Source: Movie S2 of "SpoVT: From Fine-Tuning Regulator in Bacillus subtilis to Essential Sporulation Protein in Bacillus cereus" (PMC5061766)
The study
The authors delete the gene for SpoVT, a regulatory protein made in the forespore late in sporulation, from the spore-forming bacterium Bacillus cereus ATCC 14579. They study sporulation and gene expression in the mutant by microscopy and RNA sequencing.

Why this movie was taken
It follows individual mutant cells (delta-spoVT) through sporulation; Movie S1 is the matching wild type. The cells carry gfp driven by the spoVA promoter (PspoVA-gfp) integrated in the chromosome, a reporter of forespore-specific gene expression. Left panel: phase contrast. Right panel: GFP fluorescence of the same field, in grey (brighter means more GFP signal). Taken with a 60x phase contrast objective on an agarose slide. The printed clock, read as hours:minutes, runs from 00:00 to 34:00 over 137 frames, so about 15 min per frame if evenly spaced. No scale bar is visible in the two frames checked. The strain is not labelled in the frames; it is taken from the caption and file number.

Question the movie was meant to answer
How does sporulation proceed in individual cells without SpoVT, and when, where and how strongly does the PspoVA-driven GFP signal appear?

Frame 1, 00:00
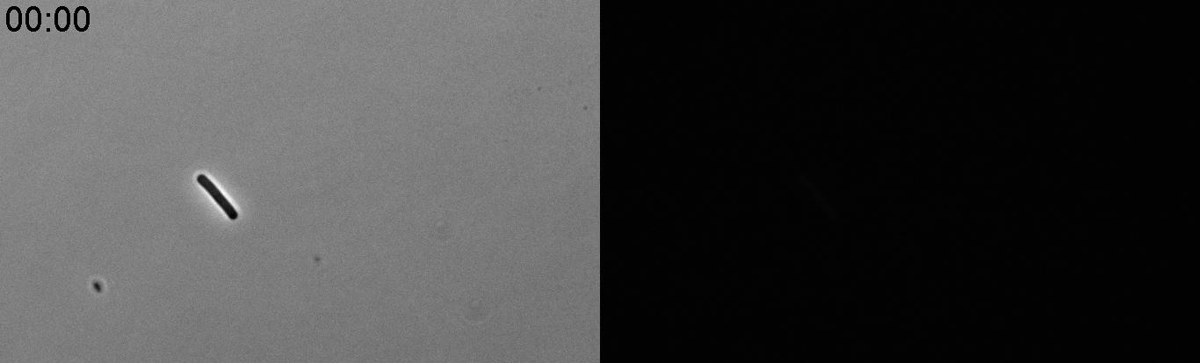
The system is a *Bacillus cereus* cell that can either keep dividing or, when nutrients run out, turn itself into a spore. In *Bacillus*, as known from other work, a starving rod divides near one pole, and the larger mother cell engulfs the smaller forespore. Sigma factor G then takes over transcription inside the forespore and switches on the spoVA operon. SpoVA proteins carry dipicolinic acid, made by the mother cell, into the forespore; as the core loses water its refractive index rises and it turns phase-bright, and the mother cell finally lyses. SpoVT, itself made under sigma G, adjusts the late forespore genes, raising some and repressing others. With spoVT deleted, PspoVA-gfp will show when each forespore starts this program and how strongly, while phase contrast shows whether a refractile spore follows.

For now the founder looks vegetative: a lone, uniformly phase-dark rod with no bright body inside and no visible septum, although phase contrast could miss a thin one. The spoVA promoter is essentially silent, since the GFP channel holds only a trace along the whole rod, barely above background. That trace is probably autofluorescence or slight promoter leakage, because real forespore expression should be confined to one compartment.

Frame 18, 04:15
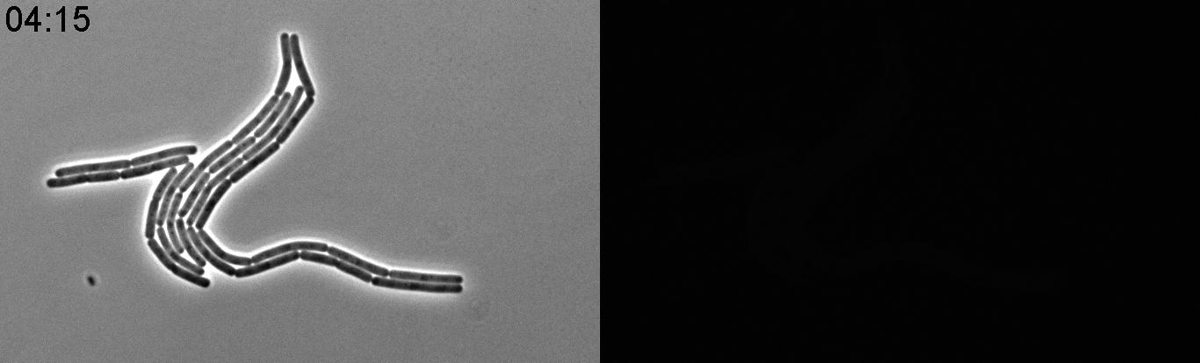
The founder has chosen growth: nutrients in the agarose still support division, so its descendants put their resources into elongation and binary fission, not spores. One rod becomes two by 00:30, four by 01:15, eight by 01:45 and roughly 30 to 40 by 04:15. Early doublings take about 30 to 45 minutes, and later ones are slower, with total cell area needing roughly 90 minutes to double after 02:00, perhaps as food begins to run down. Septa form near midcell, giving daughters of similar length, not the small polar compartment of sporulation. Daughters often stay joined end to end. The first pair hinges at its shared pole and folds side by side, and later chains bend and buckle into parallel bundles as elongation pushes them along.

SpoVT's loss does not block vegetative growth, as expected for a gene used late in the forespore, though only Movie S1 could show whether the rate is normal. The spoVA promoter remains essentially off: the faint signal follows whole cells without compartments, supporting autofluorescence or leakage. The cytoplasm now looks mottled, possibly from storage granules, but no phase-bright forespore is visible.

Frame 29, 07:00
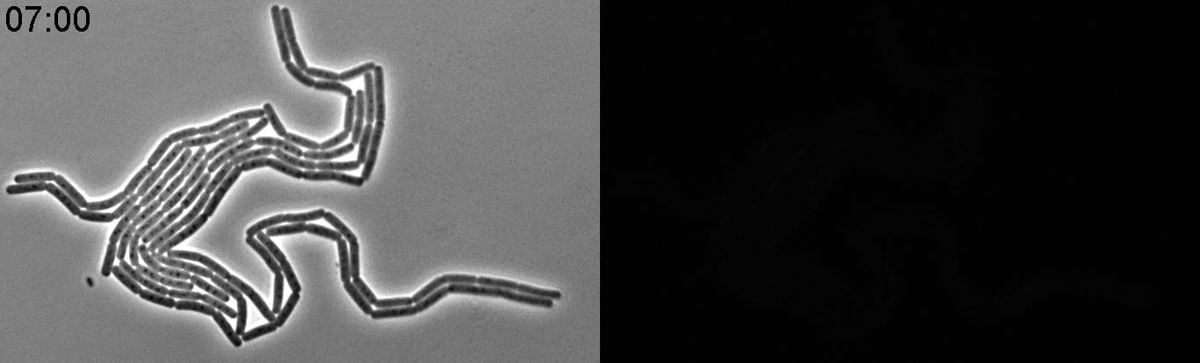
The microcolony is moving from rapid growth toward stationary phase, most likely because its food is running down. Total cell area grows by roughly half between 04:15 and 05:30, but only by about a fifth over the next 90 minutes, so growth is slowing without having stopped. Some rods still divide as elongation fades, such as those at the crest of the free double chain, so daughters become shorter. Growth is still strong enough to buckle the chains: rods stay fairly straight while the joints between them sharpen into kinks, making the septal junctions the flexible points.

The cytoplasm looks paler, and the earlier mottling has resolved into discrete dark dots along many rods. These are probably storage granules, perhaps polyhydroxybutyrate, which B. cereus stores and later mobilises during sporulation [PMC7236355]; polyphosphate is also possible.

The spoVA promoter remains essentially silent, with only faint whole-cell signal and no polar compartment or phase-bright forespore. Any commitment to sporulation has therefore not visibly reached the sigma G stage, so SpoVT's absence should not matter yet.

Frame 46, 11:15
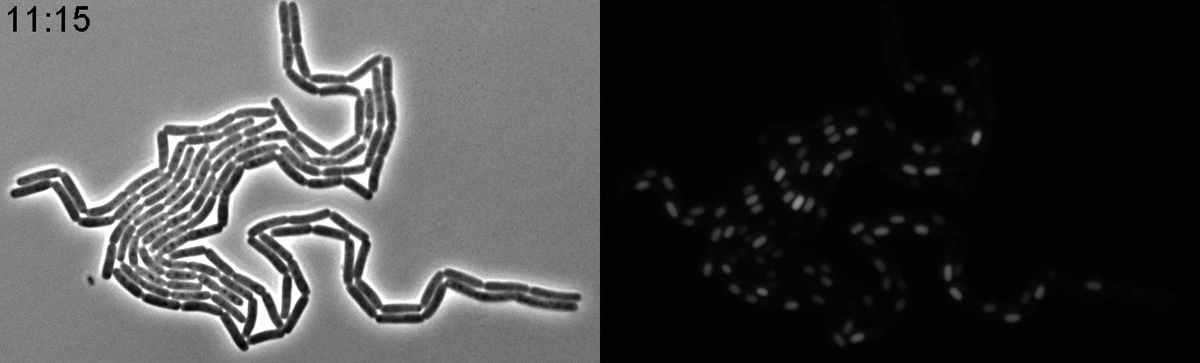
Many forespores have now switched on the spoVA promoter, so sigma G is probably active there and the cells are well into sporulation. Cell area stops increasing at about 08:15 to 08:30. A single pack forespore lights up first, as a trace at 09:00 and a clear spot by 09:15; about nine compartments are lit at 09:45, some 45 by 10:30 and about 75 by 11:15. GFP fills short ovals covering only part of each rod, while the mother cells stay dark, as expected for forespore-restricted transcription. Promoter firing probably began somewhat earlier, because GFP must fold and accumulate.

Entry is staggered: some of the earliest forespores remain among the brightest, whereas cells near the tips of the long and upper chains show little or no signal. SpoVT is therefore not needed to start spoVA transcription; whether its loss changes the level requires Movie S1.

The forespores are not yet phase-bright, so core dehydration has not visibly begun. The dark dots fade in many rods, possibly because sporulating cells are consuming stored polymer, although others still hold them at 11:15.

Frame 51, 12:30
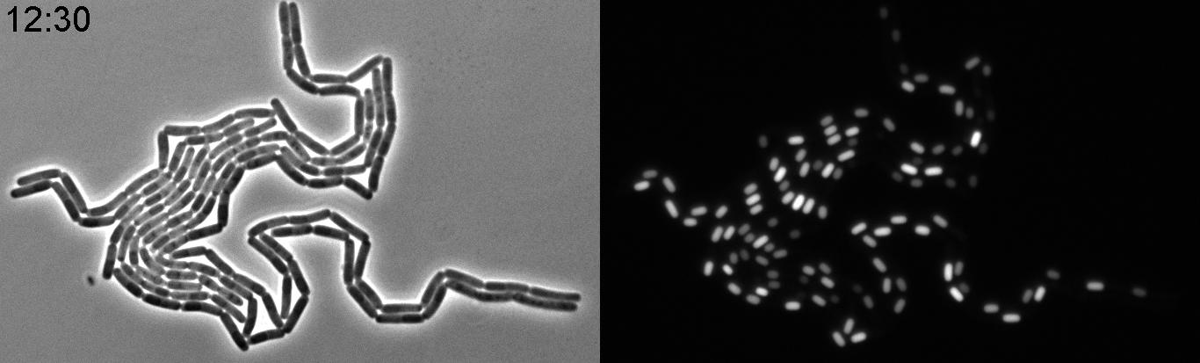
The forespores are now strongly accumulating the spoVA reporter, and more cells are joining them: lit compartments rise from about 75 to nearly 100. Those lit at 11:15 brighten steadily through 12:30 without shifting, so GFP synthesis clearly outpaces loss. GFP is usually stable and these chains have stopped growing, so little is diluted, and the signal sums past transcription instead of reporting the promoter's present rate.

Dim new ovals keep appearing between brighter neighbours, and faint compartments emerge in the upper chain and near the tip of the long chain by about 12:00. Some cells that looked silent were therefore late, not unable to sporulate. Early forespores remain the brightest, so most of the variation at this stage follows start time, although differences in promoter strength may add to it.

Mother cells stay dark, so expression remains forespore-restricted without SpoVT. Phase contrast now changes too: by 12:00 to 12:30 darker segments appear in many packed rods where GFP lies, while the dark dots become hard to find. The forespores are probably becoming denser than their mothers, but none is phase-bright, so reporter accumulation precedes any visible core dehydration.

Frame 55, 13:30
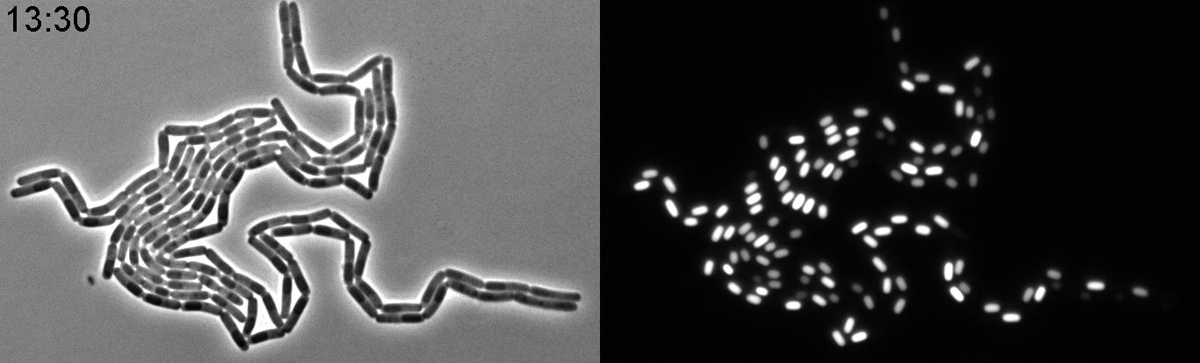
The spoVA program keeps running in forespores already committed, while the supply of new entrants slows to about ten in the hour. Lit compartments brighten steadily through 13:30 and stay in place, so GFP synthesis still exceeds loss; about a third now look clipped, so a plateau in them could be missed. The few faint new ovals appear mainly between brighter neighbours from about 13:00. These are often rounder and smaller than the older forespores, perhaps because they are at an earlier stage and still enlarging, although weak signal also makes an oval look small.

Forespores that were dim at 12:30 have more than doubled their signal in an hour yet remain well below the level their bright neighbours had already reached. Start time still predicts the brightness ranking closely, but late starters also climb somewhat more slowly after switching on, so cells probably differ in sigma G activity or synthetic capacity as well.

Mother cells remain intact and dark for GFP. In phase contrast, dark oval forespores are now plain inside paler mother cells across the pack, matching the GFP compartments. None is refractile, so core dehydration is still not apparent.

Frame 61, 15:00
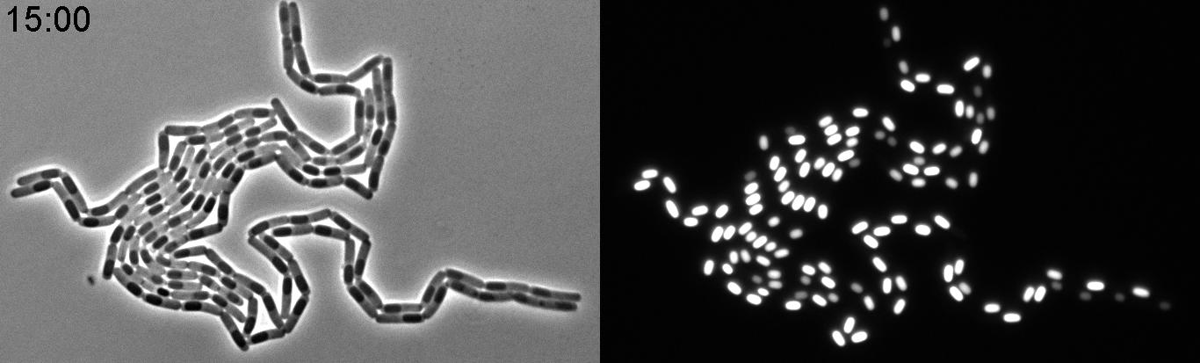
The older forespores are becoming physically more distinct from their mother cells. The dark ovals already visible in the pack sharpen from 13:30 to 15:00 and now stand out in the free chains too, matching the GFP compartments. Most of the added contrast comes from the mother cells turning paler, with the forespores darkening a little. Forespore contents are therefore denser relative to a mother cytoplasm that is probably thinning as its material is used for the spore coats and cortex. Phase-dark forespores normally precede refractile ones, so this is progress toward dehydration, but no core is phase-bright yet, several hours after spoVA expression began.

Reporter still accumulates, and many intermediate forespores have approached their clipped neighbours, as expected if start time explains much of the variation; a few late compartments are still clearly dimmer. Entry has nearly ended, with rare faint newcomers such as one near the tip of the long chain. Mother cells remain intact and GFP-dark.

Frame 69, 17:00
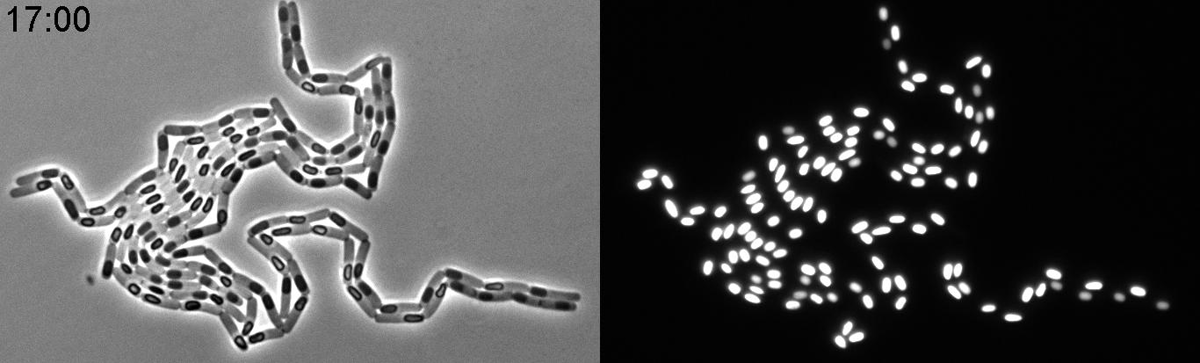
The forespores have begun turning refractile, the first visible sign that their cores are losing water. From about 15:30, starting with a pair at the bend of the upper chain, scattered forespores that had just become very dark develop a paler centre inside a dark rim. The switch takes only 15 to 30 minutes in one forespore, and the centre then keeps brightening, as in the free double chain. By 17:00 many have switched, while neighbours are still uniformly dark. This begins about six hours after the first GFP and is probably driven by dipicolinic acid entering through SpoVA channels, with the cortex helping to hold the core compact. SpoVT is therefore not needed to start this step, but it looks slow and weak: in the wild type of Movie S1 a forespore gains a bright centre typically two hours after its own GFP onset, and by 17:00 nearly all are brighter than the background.

Dim reporter compartments keep gaining signal, but some bright ovals, mainly in the free chain, now look smaller. Core shrinkage could explain this, as could less GFP light from a dehydrating core, so it need not mean the promoter is off. Mother cells pale further but remain intact.

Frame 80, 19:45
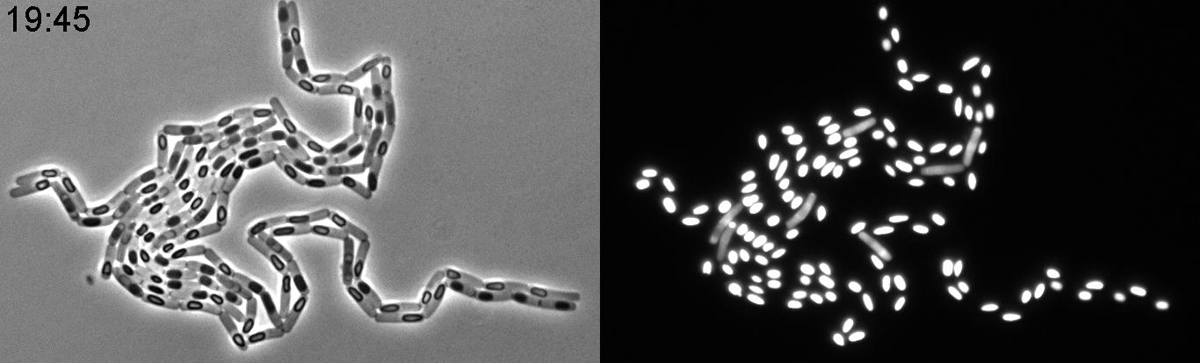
Some forespores are now failing, and their cores lose refractility first. At the bend of the upper chain, one of the earliest forespores to gain a pale centre turns wholly dark at 18:00 and swells by 18:15; by 18:30 its GFP and that of the neighbouring rod fill the mother cells. About seven rods are filled by 19:15, each within one or two 15-minute steps. In the central rod, the compact oval bulges, then vanishes as the whole rod lights up more dimly, as dilution predicts. New spoVA transcription in the mother cell should instead rise gradually and leave the oval intact. Some filled rods keep a bright remnant, and a few other forespores become knobbed or misshapen, perhaps an earlier stage of failure. The rods hold their GFP through 19:45, so the mother envelope is still sealed.

Darkening and swelling before the spill suggest that water re-enters the core, as in germination, where spores turn from phase-bright to phase-dark [PMC11841064]; a torn membrane or weak cortex could do the same. Other forespores still gain pale centres, so sporulation continues in most cells. In the wild type of Movie S1 no forespore does this by the same clock time.

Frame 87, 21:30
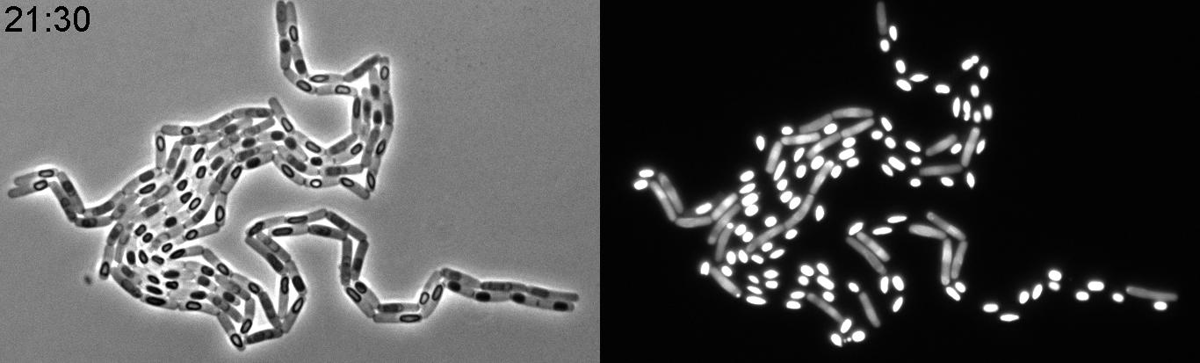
Forespore failure is spreading: the GFP-filled rods rise from about seven to more than twenty by 21:30, across the pack and in every chain, so it is no longer a rare accident. The spill itself remains abrupt, usually within one 15-minute step. A small GFP bleb beside a central forespore at 20:15 precedes filling of its rod by 21:00, and one in the free double chain at 21:15 is followed by filling at 21:30. This supports my guess that knobbed forespores are early failures: the envelope probably gives way locally before the contents mix.

Many victims had pale centres and lost them before spilling. Near the long chain's tip, one forespore turns wholly dark at 20:15, grows a knob at 20:30 and fills its rod at 21:15; another in the long chain darkens at 20:00 and is still compact at 21:30. Loss of refractility is therefore often an earlier step, by minutes to hours, and points to core rehydration, through germination-like cortex breakdown or a cortex too weak to hold the core. The movie cannot separate these.

Early-filled rods still hold GFP after three hours, so their outer envelopes stay sealed. Most forespores remain intact for now.

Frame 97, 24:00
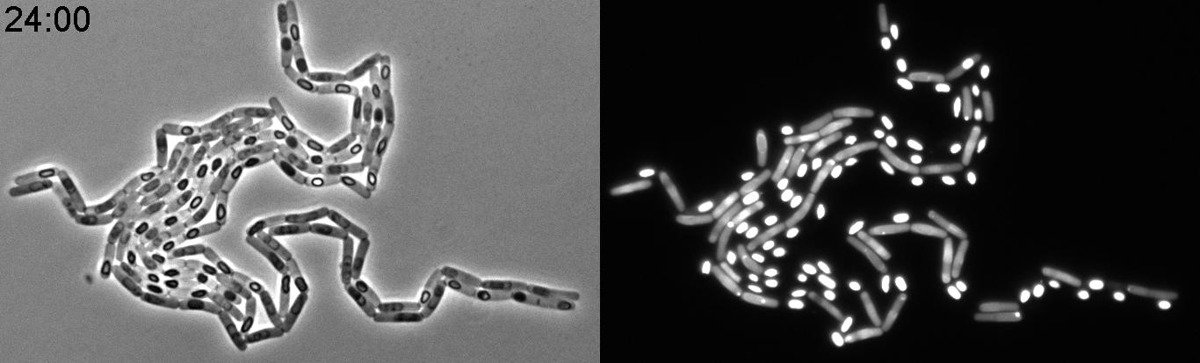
Forespore rupture is now a major route of failure, and a few affected mother cells have lost their own integrity. GFP-filled rods increase from a little over twenty to roughly forty by 24:00, in every chain and the pack, and each forespore still empties abruptly. Some leave a compact GFP remnant. One newly filled rod at the pack's edge keeps a brighter outline around a dimmer forespore-shaped region, so the contents can escape while part of the spore body persists.

The first filled rod to go dark lies in the upper pack, between 22:45 and 23:00. In the left chain, one of two parallel rods follows by 23:30 while its partner stays lit, and two more, in the upper chain and the upper pack, are dark by 24:00, the former after dimming at 23:45. Bleaching should affect all alike, so these mother envelopes probably leaked or lysed. My earlier view that the envelopes stay sealed therefore holds for most, but not indefinitely.

Other forespores remain compact, several with pale centres, but the refractile cores are mostly still small and dark-rimmed: under a quarter are brighter than the background, whereas by this clock time all wild-type forespores in Movie S1 are. Completion of dehydration is therefore poor in this mutant colony.

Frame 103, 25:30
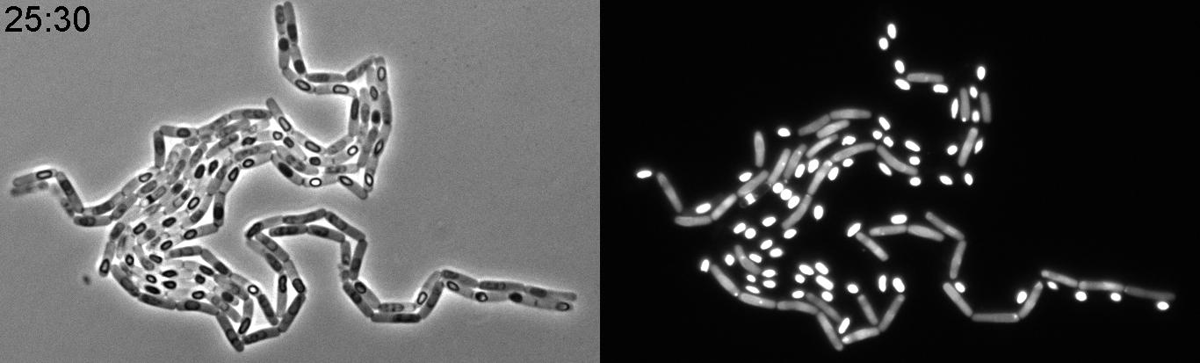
Mother-cell envelopes are now failing as a second wave behind forespore rupture. About eleven GFP-filled rods go dark between 24:00 and 25:30, mostly within one or two 15-minute steps. They include the remaining lit rod at the left chain's tip, rods in the upper chain and one of the parallel pair in the free double chain. Several rods in the pack disappear around 25:15. Neighbouring compact forespores stay bright, so bleaching or illumination cannot explain this; GFP probably escapes through leaks or lysis. The left tip's paler, less distinct rods in phase contrast support that.

Forespores also continue to rupture, for example along the pack's lower edge by 24:30 and in the free double chain at 24:15, but losses now offset these gains. Others are moving toward failure: a forespore at the upper chain's tip and one at the pack's upper edge lose their pale centres by 25:00 and 25:30 while still compact. One central forespore blebs at 24:45 yet remains compact at 25:30, so a bleb need not mean immediate rupture. Another becomes boxy within a faint rod outline at 25:15, possibly a partial leak.

Other forespores persist with pale centres, so sporulation has not failed everywhere.

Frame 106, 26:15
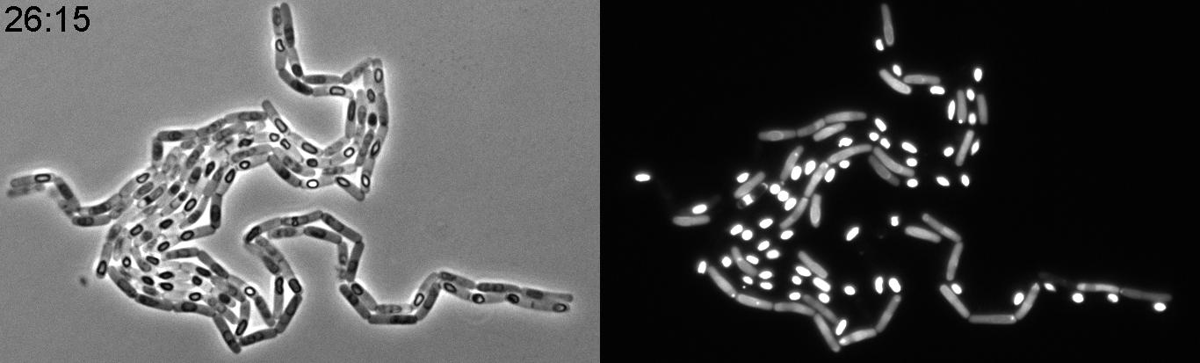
Two failures now run in sequence, forespore rupture and then loss of the mother envelope, and loss is slightly ahead. About nine GFP-filled rods go dark by 26:15, in the pack, left chain, free double chain and long chain, against about six newly filled. Some rods pass through a dim stage first, such as one at the left chain's base at 25:45, which fits GFP escaping through a leak over minutes.

Several newly filled rods keep a forespore-shaped outline, and in one the oval is darker than its surroundings. A shell, probably coat or cortex, therefore seems to outlast the membrane barrier.

One forespore in the lower pack narrows at 25:45 and is only a speck by 26:00, with no filled rod seen. Its mother may already have been leaky, or filled and emptied between frames. In the free double chain, another shrinks abruptly into a boxy remnant at 26:15, supporting partial leakage for this shape.

Many compact forespores persist, several with pale centres.

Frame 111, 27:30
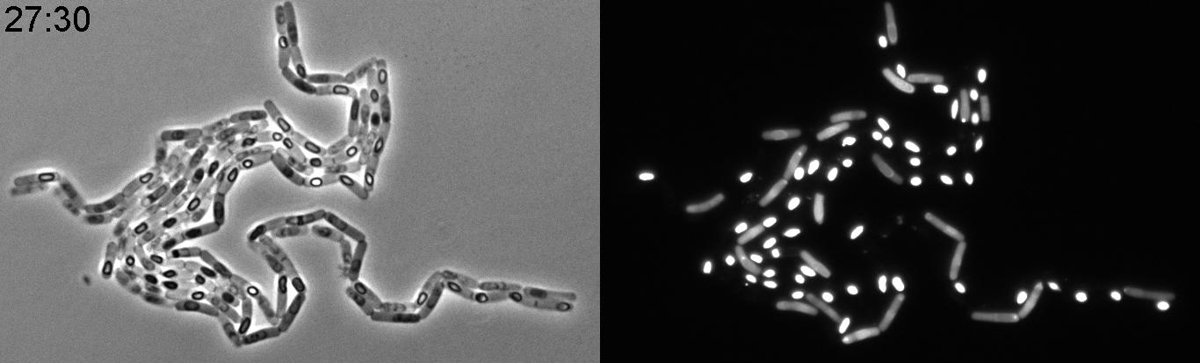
Rod clearance now clearly outpaces forespore rupture: about fourteen GFP-filled rods go dark by 27:30, against about four that visibly fill. Failure of the mother envelope is sometimes sudden and neighbouring, as when two rods along the pack's lower edge empty together by 27:00, while rods along its upper arc empty one after another. Shared age or local release of lytic enzymes could explain such clustering, but chance is possible.

The delay before clearance varies widely. One pack rod fills at 26:45 and is dark by 27:00, whereas early victims held GFP for hours, so some envelopes are already weak when their forespore ruptures. One lower-pack forespore vanishes by 26:45 without a filled rod, consistent with escape through a leaky mother.

Boxy forespores now look like leaking remnants: the pack's fades by 27:00 and the free chain's breaks into faint specks. Another becomes boxy at 27:15 and shrinks by 27:30.

Many compact forespores persist, including pale-centred ones.

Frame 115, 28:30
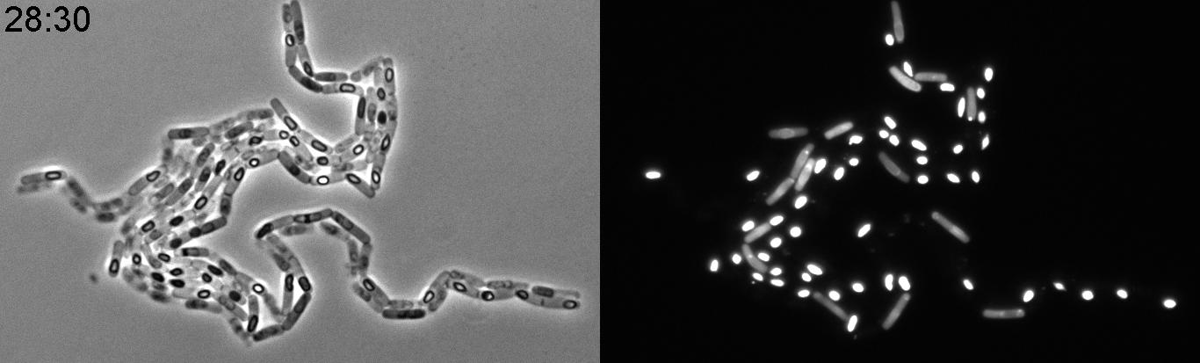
Loss of the mother envelope now dominates, while forespore rupture has become rare. About ten GFP-filled rods go dark by 28:30, but only one visibly fills: a forespore in the upper pack ruptures between 28:15 and 28:30, leaving its rod brighter toward one end, probably because some GFP is still held in a remnant. Most rods empty within one 15-minute step, including three along the lower pack together at 28:30. The one near the long chain's tip dims first at 28:00, consistent with a slower leak. In the free double chain, one of two end-to-end rods empties while its partner stays lit, so each envelope fails separately.

The boxy forespore in the pack narrows to a small block inside a faint rod outline and is gone by 28:15, strengthening the leaking-remnant reading. Another pack forespore turns from elongated to round at 27:45 but stays bright; it may have tilted inside a lysed, softened mother.

Many compact, pale-centred forespores persist, so the most fragile ones may already be gone.

